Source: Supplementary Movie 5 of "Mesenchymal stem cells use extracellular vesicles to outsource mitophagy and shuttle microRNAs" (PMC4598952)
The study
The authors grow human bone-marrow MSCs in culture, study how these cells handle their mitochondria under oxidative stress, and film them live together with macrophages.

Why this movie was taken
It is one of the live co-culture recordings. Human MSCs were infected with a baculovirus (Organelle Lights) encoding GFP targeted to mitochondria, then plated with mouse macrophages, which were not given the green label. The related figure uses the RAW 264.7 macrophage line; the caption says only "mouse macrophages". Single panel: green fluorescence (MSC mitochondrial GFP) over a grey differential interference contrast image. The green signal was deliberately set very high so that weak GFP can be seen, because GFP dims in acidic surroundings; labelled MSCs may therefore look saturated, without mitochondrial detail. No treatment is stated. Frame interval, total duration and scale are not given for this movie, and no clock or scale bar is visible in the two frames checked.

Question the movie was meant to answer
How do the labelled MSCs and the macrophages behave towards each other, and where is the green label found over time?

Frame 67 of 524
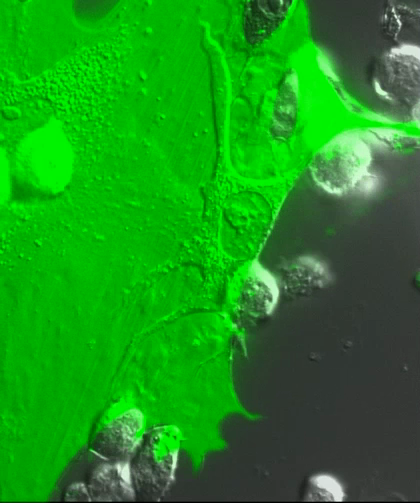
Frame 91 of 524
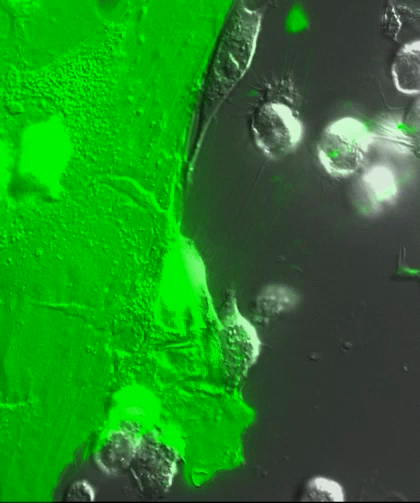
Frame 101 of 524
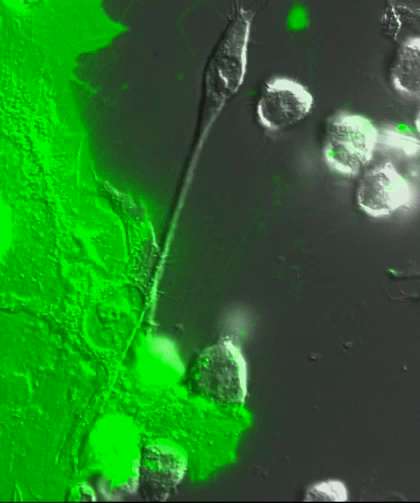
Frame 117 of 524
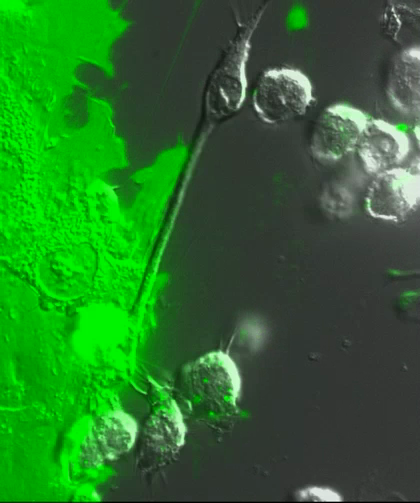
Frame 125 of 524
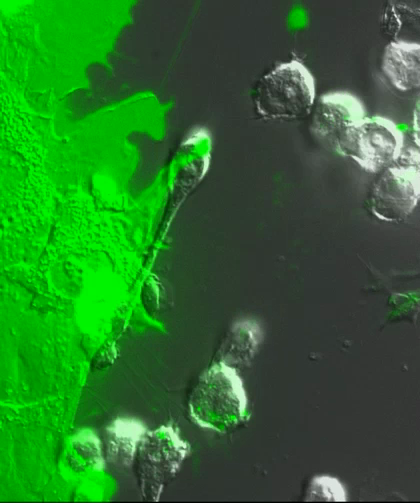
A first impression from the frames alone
A small out-of-focus body stays tethered to the carrier macrophage and travels with it. Seen: a blurred pale body sits beside this macrophage from about 60. The macrophage tapers to a point aimed at it (90-105), and fine straight threads run toward it at 117. As the carrier walks off (135-209), the body keeps nearly the same offset. It is still beside the presumed daughters at 314-344. The notes treat it only as a nearby blurred cell. Inference: it could be a loosely attached macrophage held above the focal plane, a dying cell being held, or a large fragment. It could supply material to the carrier, and it complicates the division reading because it is a possible extra cell.

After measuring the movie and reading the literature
A macrophage tows a grainy body through division
In one movie, one macrophage carrying green stem-cell material stays joined to a pale, grainy, cell-sized body, which swings around it at a nearly fixed distance as it walks, rounds up and divides, and then stays beside one daughter; whether that body is a dead cell was not tested.

What the body is was not tested: there is no viability dye, membrane dye or z-stack, and a texture measure did not separate it from living macrophages (0.08-0.15 against 0.06-0.18). What can be shown is that it is physically linked to the carrier, in one macrophage, with one body, in one movie.

The body appears at about frame 42 and can be followed to about 344 with brief losses. Only 293 of 524 frames are distinct, and real time is unknown. While the carrier moves down the field and returns, the body goes with it: over 33 hand-placed positions the separation is 57 +/- 7 px, against 24 px of spread for a stationary body and at least 20 px for time-shifted tracks. Recentring the body on its own brightness changes nothing. The evidence comes mainly from frames 59-150; in 215-294 the carrier hardly moves, and step correlation is weak evidence because another macrophage gave a similar value. The distance is kept but the direction is not: the body pivots through 80 degrees, like something held at one point. A short stalk or contact is visible when it is in focus; several of the pointed tips cited by the first reader miss it.

The division reading stands. The carrier is one cell at frame 298 and two by 300-302, and the body is a third object before, during and after. It then keeps 46-55 px from the nearer daughter.

It shows no sign of feeding green material to the carrier: its green excess falls to that of an unlabelled macrophage, and the dot over it is on the substrate. My best guess is a dead cell bound but not engulfed, at about 55%; a live attached macrophage is the main rival.

The repeat is weak. In Movie 4 pale bodies sit one cell diameter from one macrophage, but it moves too little to show attachment. A granular clump lies among macrophages in Figure 2f-h. I found no mention in the passages, figures and supplement checked.

Tethering of dead cells as a step separate from engulfment is established (PMC4669813), as is long attachment before uptake in astrocytes (PMC3312890). What is left is one body retained through one division. After frame 358 a second body and a gap at 398-417 break identity, so the lobe at 515-523 cannot be assigned to the same body. Annexin V with a membrane dye and z-stacks would decide.

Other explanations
1) Live, loosely attached macrophage above the focal plane: about 25%. For: near cell size, macrophages clump here, and its texture is not measurably different from living ones. Against: ragged outline, no spreading or crawling noticed.
2) A raised lobe of the carrier, or a large fragment shed by a macrophage: about 14%. For: a stalk, and at 515-523 lobe and body look continuous. Against: persists through mitotic rounding and is a separate object after cytokinesis.
3) MSC fragment: about 4%. Against: green no higher than in an unlabelled macrophage once the MSC has receded; a fragment without mitochondria is not excluded.
4) Coincidental neighbour or successive bodies within 59-344: about 2%. Against: 7.0 px against at least 19.8 px in shifted tracks and near-continuous visibility. After 358 replacement is quite possible.
5) Stage drift or ghost image: very unlikely. Debris is fixed in frames 45-189, the bearing changes by 80 degrees, and the body goes in and out of focus independently of the carrier.

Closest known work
Nearest, opened (passages): PMC4669813. Macrophages tether apoptotic cells to their surface, and tethering is separable from engulfment. Same, if our body is dead: a corpse held outside. Differs: defined apoptotic targets with antibody-checked binding; no towing or mitosis in the passages read.
PMC3312890 (opened): astrocytes gather corpses, many still attached after 1 day and engulfed later. Differs: non-migrating cells.
PMC7262594 (opened): fly macrophages draw debris in with filopods. Differs: leads to engulfment.
PMC7612538 (opened): macrophages carry several engulfed corpses with unchanged basal motility. Differs: corpses are inside.
PMC3728300, PMC4669715: not opened, abstracts only.
Left as new: one attached body kept through one macrophage division; not found in six searches, which are a limited test.

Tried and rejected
Automatic segmentation: lost the carrier in many frames, dropped. Step correlation as proof: weakened by the bottom macrophage, r = 0.46. Granularity as evidence of death: not supported by the texture measure. Movie 4 as a repeat of towing: the carrier moves too little and step r is 0.10-0.15. Green load on the body: MSC glow and a substrate dot. Tips aimed at the body: not systematic. One body to the last frame: gap at 398-417 and second body at 358. Origin before frame 42: not traceable.

